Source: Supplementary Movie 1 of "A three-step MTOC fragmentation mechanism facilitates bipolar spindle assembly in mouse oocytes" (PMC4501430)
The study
Mouse oocytes lack centriole-containing centrosomes; their spindle microtubules are nucleated by multiple acentriolar microtubule-organizing centres (MTOCs). The authors film live oocytes isolated from ovaries and released from prophase arrest, to learn how a two-poled meiotic spindle is built from these MTOCs.

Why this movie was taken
It is part of the basic description, in an oocyte with no inhibitor treatment described. The oocyte was injected with mRNAs for EGFP-Cep192 (green, MTOCs) and H2B-mRFP1 (magenta, chromosomes). Microtubules are not labelled. Left panel: projection of 25 confocal sections, 1.5 µm apart. Right panel: computer 3D reconstruction of the MTOCs (grey) from the same oocyte, made by thresholding the Cep192 signal; MTOCs not incorporated into the spindle region were removed by hand. One frame about every 10 min. The clock shows h:min relative to nuclear envelope breakdown (NEBD, 00:00), from -01:00 to 05:10. No scale bar is visible in the frames seen.

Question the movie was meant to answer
What happens to the number, size, shape and position of the MTOCs, relative to the chromosomes, from before NEBD through spindle assembly?

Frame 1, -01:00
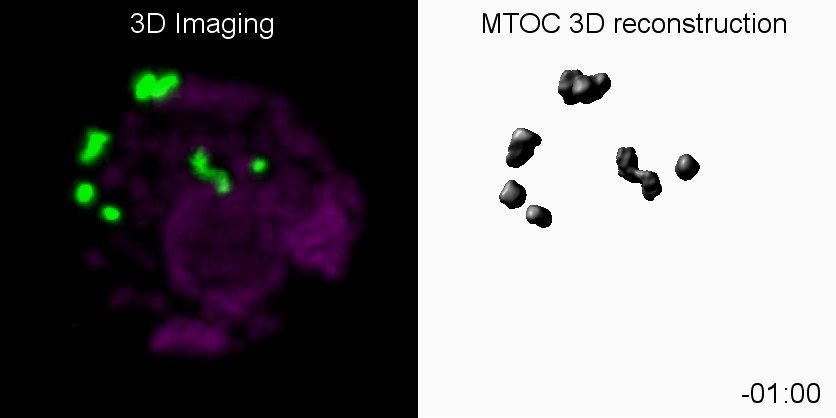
This is a fully grown mouse oocyte an hour before its nuclear envelope breaks down, with the nucleus (germinal vesicle) still intact and the spindle-building material still packed into a few large bodies. The oocyte has no centrioles, so it must build a two-poled spindle from acentriolar MTOCs, clusters of pericentriolar proteins marked here by Cep192, a scaffold that in other cells recruits the kinases and γ-tubulin needed to nucleate microtubules. Release from prophase arrest lets Cdk1 activity rise, leading to NEBD and chromosome condensation. The film asks how a few uneven MTOCs become material that can be shared between two poles.

H2B shows chromatin still spread through a rounded nucleus, with a rim around the large nucleolus and denser patches near the nuclear edge, probably heterochromatin; no separate condensed bivalents are visible. The reconstruction resolves six MTOC bodies of very unequal size, from a large lobed mass to small compact ones. Four lie along one side of the nuclear margin. Two overlie the nucleus, and because this is a projection they probably sit on its upper or lower surface rather than inside. One of these is already drawn out and bent, which could mean early stretching along the envelope or just touching MTOCs.

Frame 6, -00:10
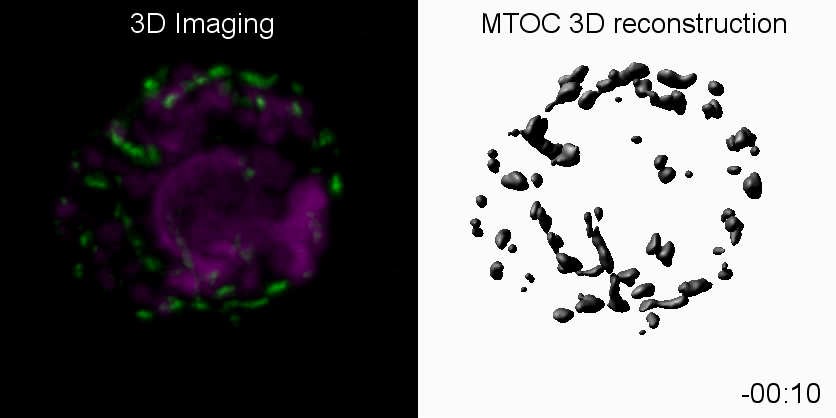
The oocyte is breaking its few large MTOCs into many small ones and spreading them over the nucleus before the envelope opens. Stretching comes first: by -00:40 the largest bodies have become ribbons along the nuclear surface, while about three smaller ones stay compact, supporting early stretching of the bent MTOC noted at -01:00. Splitting and spreading then accelerate. At -00:30 about a dozen pieces still favour the original side; by -00:20 they encircle the nucleus, and by -00:10 there are several dozen, some in beaded strings that look like ribbons mid-break. Each piece is smaller and dimmer in Cep192, as expected if existing material is being divided, though 10-minute sampling cannot exclude some new assembly.

The curved paths suggest pulling along the envelope, probably by envelope-anchored dynein walking on microtubules, after kinases such as Plk1 loosen the MTOC scaffold; neither is visible here. H2B still outlines the nucleolus and shows no clear separate bivalents, so fragmentation begins before the chromosomes are exposed to cytoplasm.

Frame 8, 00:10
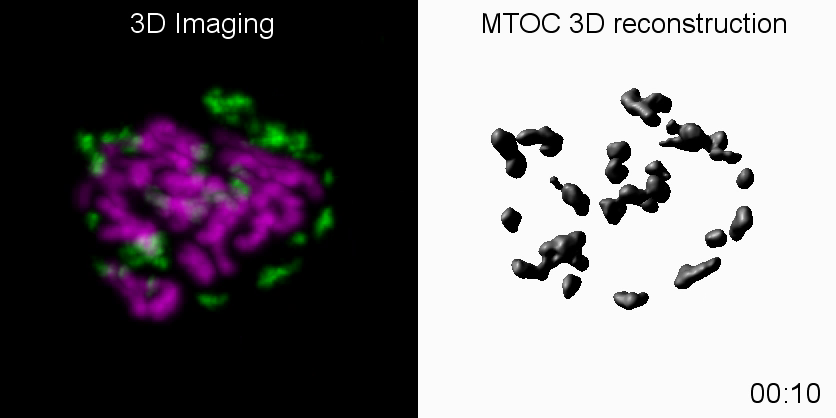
The nuclear envelope opens, and the oocyte begins regrouping its scattered MTOC fragments around the newly exposed chromosomes. By 00:00 H2B no longer rims the nucleolus and the chromatin has condensed into a tighter mass. The MTOC shell has drawn inward with it, as expected once the envelope stops holding it open. By 00:10 the chromosomes are distinct thick rods and loops, probably bivalents.

The reconstruction falls from several dozen bodies to about thirty, then to roughly fifteen larger, knobbly ones, some overlying the chromosomes and none yet forming two poles. This need not be fusion: Cep192 in the larger clusters looks granular, so small pieces may be packed too closely for thresholding to separate, and hand removal of outlying MTOCs also affects the count.

Loss of the envelope probably lets chromatin-generated RanGTP promote microtubule growth from the MTOCs, with motors gathering the fragments; microtubules are unlabelled, so this is inference.

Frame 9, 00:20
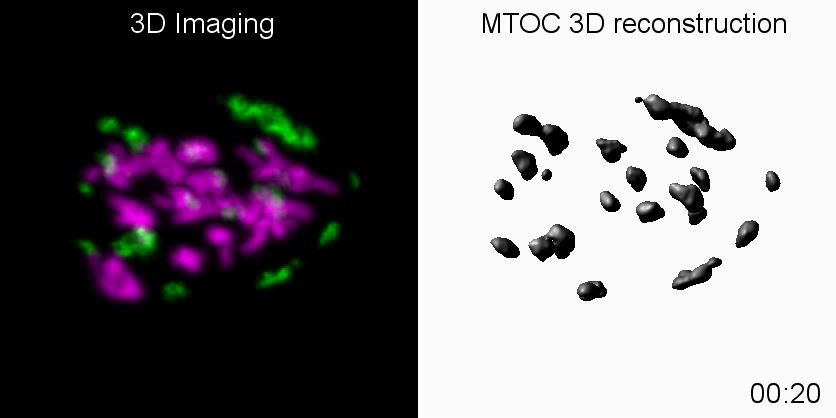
The oocyte is reshuffling its MTOCs rather than simply merging them, and no poles have formed yet. Two neighbouring Cep192 clusters at one edge of the chromosome mass now form one long band, while the branched chain that overlay the chromosomes has been replaced by several compact, separate bodies. The reconstruction counts slightly more bodies than at 00:10, roughly eighteen against fifteen, so the steep fall in number has paused. This exchange supports the earlier caution that the large clusters may be loosely packed fragments rather than fused material.

The bivalents look shorter and blockier, consistent with continuing condensation, and their mass has narrowed along one axis while keeping its length along the other. MTOCs remain both around it and over it. Probably new microtubules are growing among the chromosomes, with motors such as kinesin-5 and dynein pushing and pulling MTOCs locally before a common axis exists. The narrowing could be the start of such an axis, or just a turn of the mass in projection.

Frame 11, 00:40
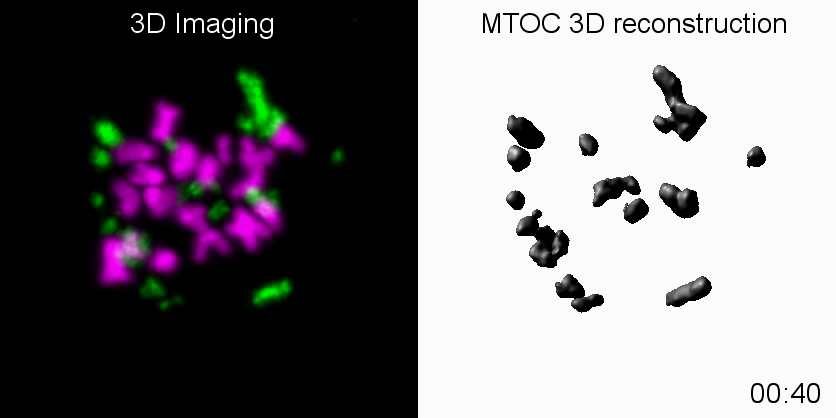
The oocyte resumes gathering its MTOC fragments by local clustering, still without choosing two poles. The reconstruction drops from about eighteen bodies to about a dozen as neighbours join. Several compact bodies over the chromosomes become an arched chain with one beside it, and two pieces beyond one edge of the mass meet as a rod between 00:30 and 00:40. The long band swings to point outward, thickening at the end nearest the chromosomes. Opposite it, smaller MTOCs line the chromosome mass in a loose arc, while a few still overlie it. Probably minus-end-directed motors such as dynein or HSET draw neighbours together along shared microtubules, though lumpy outlines still allow close packing rather than fusion.

H2B resolves shorter, better-separated blocks and crosses, as expected of condensing bivalents. Their mass has shortened along its long axis and broadened across it, so the narrowing at 00:20 was not the start of a lasting spindle axis.

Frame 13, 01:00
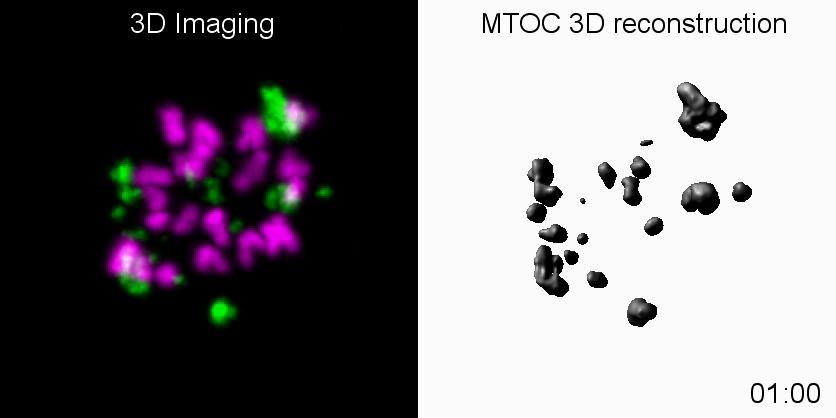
The oocyte is compacting its larger MTOCs while its bivalents spread into an open ring, but it still has no two poles. The outward-pointing band shortens into a lumpy mass against an outlying bivalent, the outlying rod shortens to a rounded body (partly, perhaps, by turning end-on), and the cluster beside the chromosomes opposite the MTOC arc rounds up. Along the arc, two neighbours join by 00:50. Clustering and crosslinking motors probably draw each aggregate inward, as before.

Gathering is not one-way: the reconstruction holds near a dozen bodies at 00:50, then rises to about sixteen, as central clusters separate and small pieces appear, some perhaps only crossing the threshold.

By 00:50 the bivalents leave a gap at the centre of their mass, with Cep192 bodies in or over it, and they stay spread at 01:00. In other work on mouse oocytes, chromosomes move to the surface of a growing microtubule ball; this ring may reflect that, though microtubules are unseen here.

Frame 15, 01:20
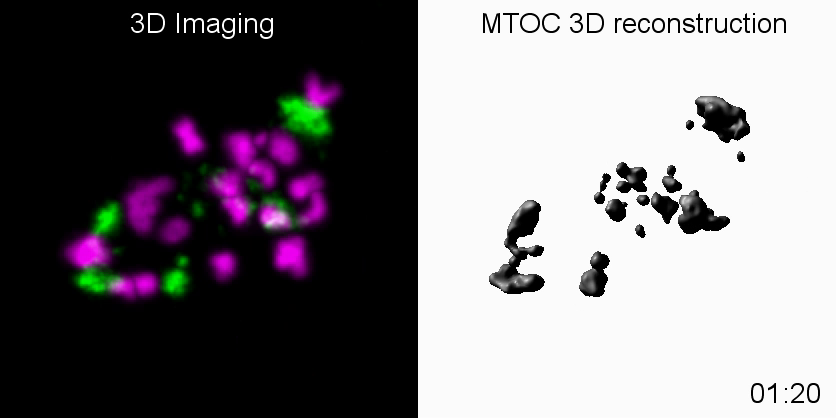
The oocyte now begins stretching its MTOC array along one axis, the first hint of two ends in what had been a rounded cluster. The large Cep192 mass beside the outlying bivalent and the MTOC arc opposite it move apart, widening their separation by roughly a fifth. The arc's separate bodies join into one branched chain, and the outlying rounded MTOC moves in toward it, so the array narrows sideways. These ends are not yet poles: one is broad, and about ten small MTOCs plus a larger cluster remain between them. The total stays near sixteen, so gathering at the ends coexists with splitting in the middle.

Kinesin-5 probably drives the separation by sliding antiparallel microtubules apart, although an elongated array tilting in projection could contribute. The bivalents lose their ring and spread along the new axis; some stay beside the end MTOCs, perhaps carried outward with them, and no metaphase plate exists.

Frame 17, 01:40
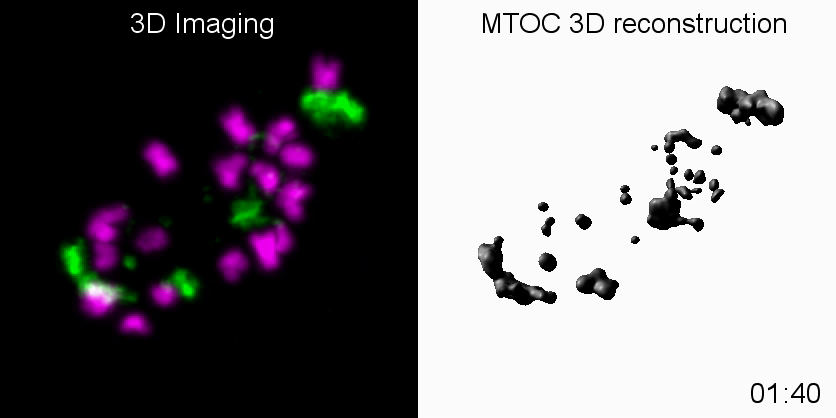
The oocyte keeps elongating its MTOC array, and the two ends are becoming more pole-like although much MTOC material still lies between them. The separation between the large end MTOC and the opposite arc grows at both steps, by roughly another sixth in total. Continued lengthening favours real elongation over the tilt raised at 01:20, without excluding it. The branched arc fills in as one curved band with its neighbour still separate, while the opposite mass broadens into a lumpy bar. Both ends remain wide rather than focused.

Much of the central group first joins the large central MTOC as one branched aggregate, taking the reconstruction down to about eleven bodies at 01:30. By 01:40 it breaks up again and small MTOCs string out along the axis, some in a thin chain toward the large end MTOC, so the total climbs to nearly twenty. Joining and dispersal thus alternate in the middle. Kinesin-5 sliding probably spreads pieces outward, where minus-end motors could gather them.

The bivalents spread along the array with a gap opening between two groups. Some even sit outside the end MTOCs, so a bipolar axis is emerging well before chromosome alignment.

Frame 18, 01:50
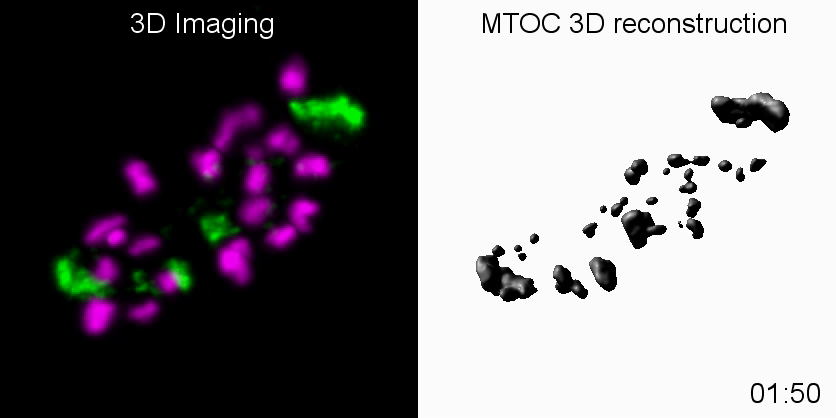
The oocyte pauses its elongation and redistributes the MTOC material between the two ends. The end-to-end separation is almost unchanged from 01:40, while the curved arc shortens into a thicker, more compact mass, a step toward a focused pole. The opposite end remains a broad bar.

The large central MTOC shifts toward the arc and loses its extended tail, while small MTOCs string out on both sides of it. The reconstruction shows roughly two dozen bodies, slightly more than before, so dispersal in the middle still outpaces gathering; dim pieces crossing the threshold may add to the count. Sliding by kinesin-5 and pulling by dynein or HSET probably sort these pieces, and the large cluster's shift hints that whole aggregates can be carried poleward as well as split.

The bivalents change places and orientation without forming a plate, and one still lies beyond the bar-shaped end. A long, bent H2B shape could be a stretched bivalent or two overlapping ones. Their attachments are probably still unstable.

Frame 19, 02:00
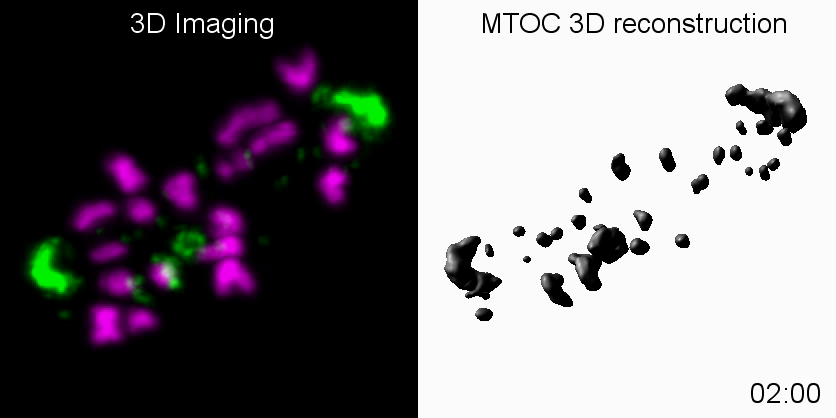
The oocyte lengthens its MTOC array only a little after the pause at 01:50, but its two ends look more like poles. The end MTOCs appear about 14% further apart, yet chromosomes and MTOCs all look roughly a tenth larger in this one frame, probably a display change; allowing for it, the gain is only a few per cent. The arc becomes a smoother crescent, its concave side facing the chromosomes, and the bar curves into a hook with small MTOCs gathered just inside it. Probably dynein or HSET draws this material poleward while kinesin-5 sliding maintains or slowly extends the length.

The large central MTOC moves toward the arc and, with scale allowed for, closes roughly a tenth of the gap to it while falling further behind the opposite pole. It now touches or overlaps a neighbouring cluster in projection. The total stays near two dozen, so the earlier rise has levelled off, but much MTOC material has yet to be sorted.

The bivalents remain scattered along the array, with no plate. Two long H2B shapes now lie parallel near the array axis, which could mean bivalents stretched by early attachments, or simply overlapping ones.

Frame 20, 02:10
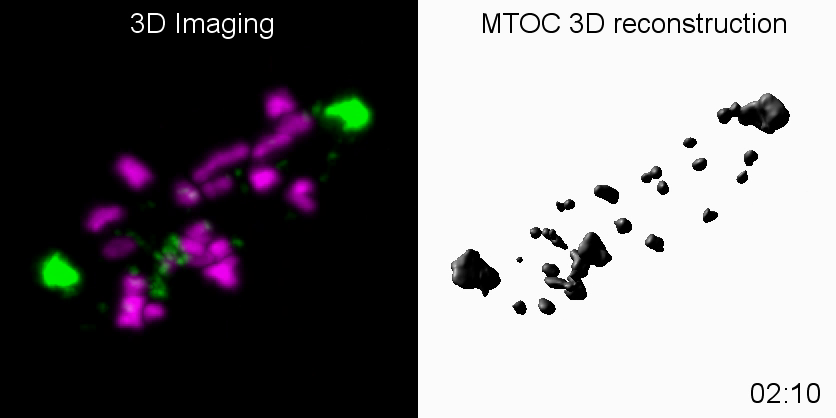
The oocyte now focuses both ends of its MTOC array into compact poles, while the poles edge further apart. The crescent and the hook each condense into a dense Cep192 mass, and the hook seems to take in most of the small MTOCs that lay just inside it, leaving a short tail. Pole-to-pole separation is about 9% greater than at 01:50; it looks slightly shorter than at 02:00 only because that frame is displayed larger. Probably dynein (with NuMA) or HSET gathers microtubule minus ends and their MTOCs while kinesin-5 still pushes outward.

Sorting is incomplete: the total is still about twenty, and the large central MTOC and its neighbour become a looser, granular chain. That supports the view of such clusters as packed fragments that can come apart.

The bivalents near both poles shift inward, including the one formerly beyond the bar, so the poles now stand clear of chromosomes. This may be early congression, though no plate exists. The two long H2B shapes now lie nearly end to end along the axis, favouring bivalents stretched by spindle forces, without excluding overlap.

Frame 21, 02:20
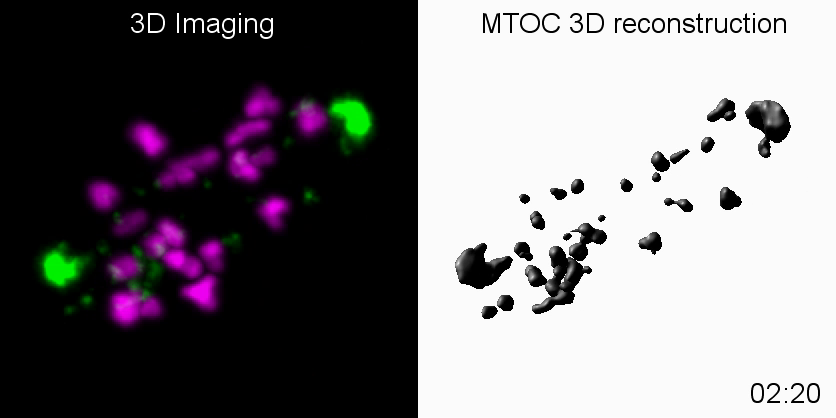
The oocyte holds its pole-to-pole length while it keeps sorting the leftover MTOCs between its poles. Pole separation is essentially unchanged since 02:10, suggesting that outward and inward forces are roughly balanced for now. The central granular chain loosens into dimmer, separate pieces, raising the reconstruction to about twenty-five bodies and supporting the packed-fragment view.

Small MTOCs beside the pole nearer this chain lie closer to it, and that pole now has a projection facing the middle, perhaps newly joined fragments. Minus-end motors probably carry fragments poleward, but loss is possible too: the opposite pole's inward tail has gone, and a separate cluster lies there.

Several bivalents in that opposite half shift inward, consistent with early congression, while one stays near the pole and no plate exists. The long H2B shape nearest that pole has separated into a rod and this rounded body, so it was at least partly two bivalents rather than one stretched bivalent, as favoured at 02:10.

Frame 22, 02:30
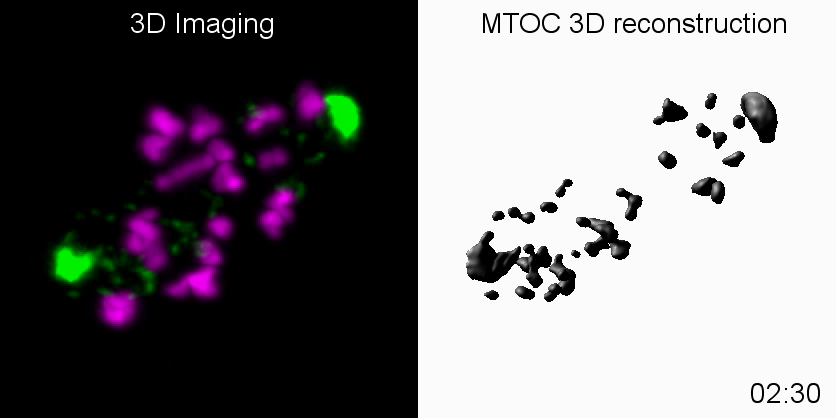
The oocyte is dividing its leftover MTOCs into two pole-side groups, and the array shortens slightly as it does so. Pieces scattered near the middle at 02:20 give way to a sparser zone, with about nine small MTOCs now gathered in one half. In the other, the granular chain has separated into a cluster beside the pole and a branched one nearer the middle. The total stays in the low twenties, so sorting is largely redistribution. The pole beside the divided chain extends a longer inward projection, probably fragments being drawn in by dynein or HSET. The opposite pole becomes a smooth crescent as the small body beside it disappears, perhaps absorbed.

Pole separation drops by about 6%, perhaps because inward forces briefly win, though tilt could produce this.

Bivalents reshuffle without forming a plate: one probably moves inward, while another still abuts a pole. The remaining rod stays thin and roughly parallel to the spindle axis, consistent with a bivalent under tension.

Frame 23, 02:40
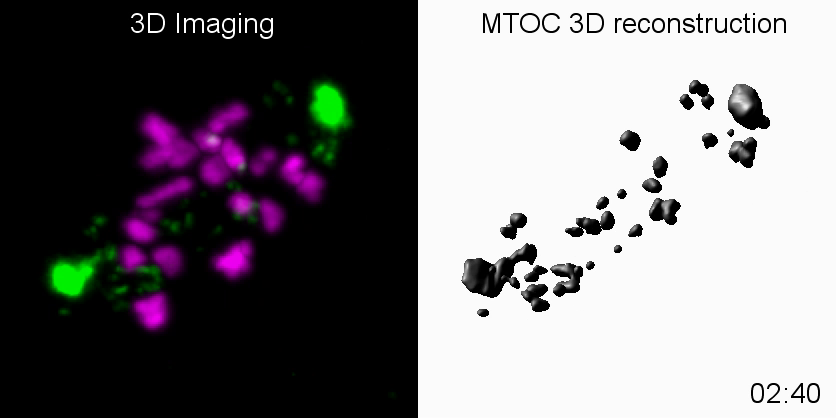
The oocyte draws its bivalents away from the poles while its leftover MTOCs mix again between them. The bivalent that abutted one pole is no longer there, and the one near the opposite pole has shifted inward, so the chromosomes occupy a shorter stretch of the axis. This is the clearest sign yet of congression, probably driven by kinetochore attachments and plus-end-directed forces on chromosome arms, though no plate exists. The thin rod still lies along the axis, as expected under tension.

The sparse middle zone is repopulated: the branched cluster has broken into small bodies, and several MTOCs from the other half now lie nearer the middle, some overlying bivalents. The division into two pole-side groups at 02:30 was therefore not lasting. Other pieces gather beside the poles, and the crescent pole becomes rounder and more compact. The total rises to the high twenties, while pole separation holds, suggesting balanced forces as sorting continues.

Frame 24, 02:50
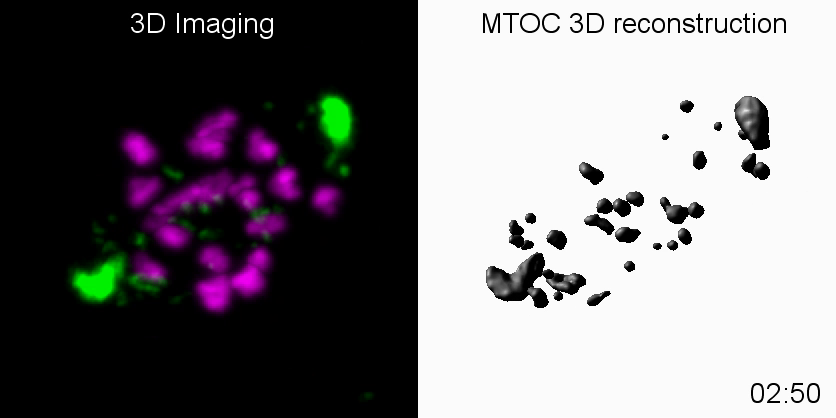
The oocyte shortens its MTOC array again while its bivalents go on closing up along the axis, around a centre rich in small MTOCs. Pole separation falls by about 7%, mostly because one pole moves inward; the branched Cep192 cluster beside that pole hardly moves, so here pole and fragments meet largely by pole movement. That pole bends into a cup with a thick arm toward the chromosomes, probably its former thin projection filling in. Dynein- or HSET-driven contraction could do this, though tilt remains possible.

About a dozen small MTOCs now occupy the middle, and the total stays in the high twenties, so sorting has not advanced.

Most bivalents now surround this region, perhaps pushed to the edge of a dense microtubule core, as other work in mouse oocytes suggests. They nevertheless occupy roughly a tenth less of the axis than at 02:40, somewhat more than the poles have closed, so congression continues even though one bivalent lies close to the advancing pole. The thin rod appears longer but unevenly bright, favouring overlap with another bivalent over sudden stretching.

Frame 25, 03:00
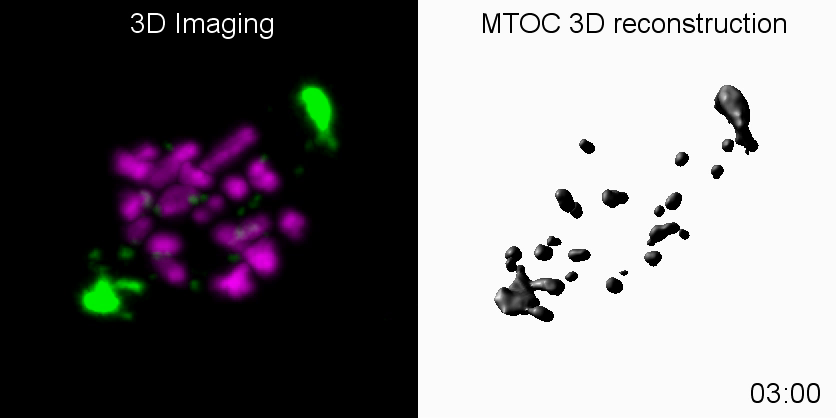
The oocyte adds leftover MTOC fragments to both poles while its bivalents draw further toward the middle, so the sorting that stalled at 02:50 resumes and congression continues. The cup-shaped pole and the branched Cep192 cluster beside it become one compact body with several arms, and the opposite pole gains a tail where small separate pieces lay. The reconstruction falls from the high twenties to about twenty bodies, mainly by this joining at the poles, though some dim pieces may have dropped below threshold. The arms still look like attached fragments rather than fused material, probably being reeled in by dynein or HSET.

Pole separation is unchanged while the axis turns slightly, so the contraction has stopped.

The bivalents clear both poles and occupy a little over a fifth less of the axis, but form no plate. The long uneven H2B rod is no longer there as one shape, supporting overlap; several shorter rods now lie near-parallel to the axis, consistent with bivalents coming under tension toward both poles.

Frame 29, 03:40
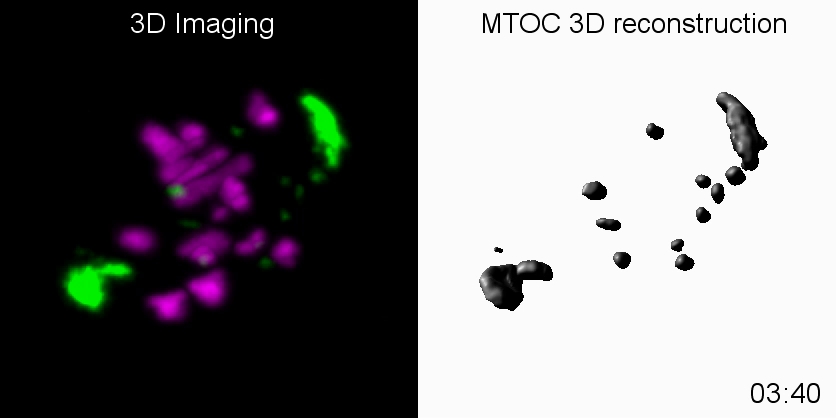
The oocyte clears many of its leftover MTOCs to the poles and briefly lines up its bivalents across the spindle. The reconstruction rises to the high twenties at 03:10, then falls to about thirteen by 03:40. A trail of small Cep192 bodies shifts stepwise from the chromosomes toward one pole and is nearly gone, while bodies on the other side leave the chromosome mass and string out toward the opposite pole, which broadens into a crescent. This probably reflects poleward transport by dynein or HSET followed by joining, although some fragments may fade below threshold.

By 03:20 the bivalents form a rough band across the axis, several as parallel rods pointing poleward, as expected under tension from both sides. The band then loosens: one bivalent lies beside the crescent pole at 03:40 and others drift toward the opposite pole, suggesting attachments are still being corrected. Pole separation holds, so sorting proceeds without net elongation. One MTOC stays against the ends of the rods, perhaps held by kinetochore-bound microtubules.

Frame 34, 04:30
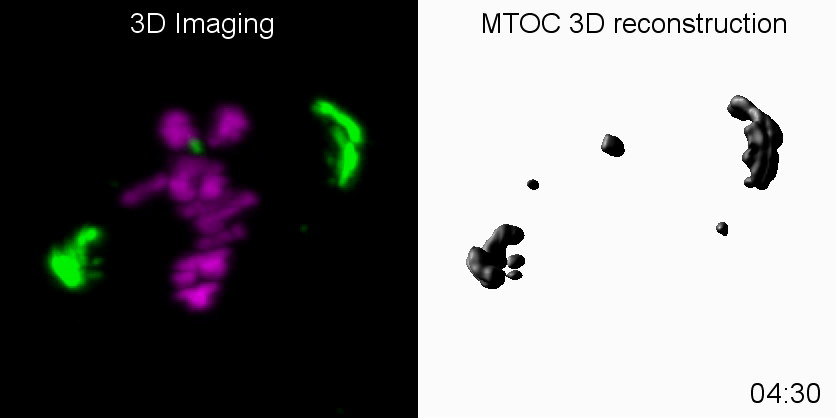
The oocyte completes most of its MTOC sorting and gathers its bivalents into a rough metaphase plate. By 04:00 the bivalents that lay near both poles have rejoined a narrow band across the axis, suggesting that the 03:40 loosening was transient attachment correction. The plate stays imperfect: by 04:30 one thin rod extends toward a pole, probably pulled by attachments, and two rounded bivalents sit at the plate's edge.

The reconstruction falls from about thirteen bodies to about seven. Small Cep192 bodies string out between the plate and each pole, and most then vanish as both poles grow finger-like extensions, consistent with transport by dynein or HSET and joining, though some may fade below threshold. The fingers suggest that fragments are clustered rather than fused. Pole separation changes little as the axis turns, so sorting does not depend on further elongation.

The MTOC held against the rods probably stays with the chromosomes, now between the two edge bivalents, hinting that bound microtubules can trap a fragment.

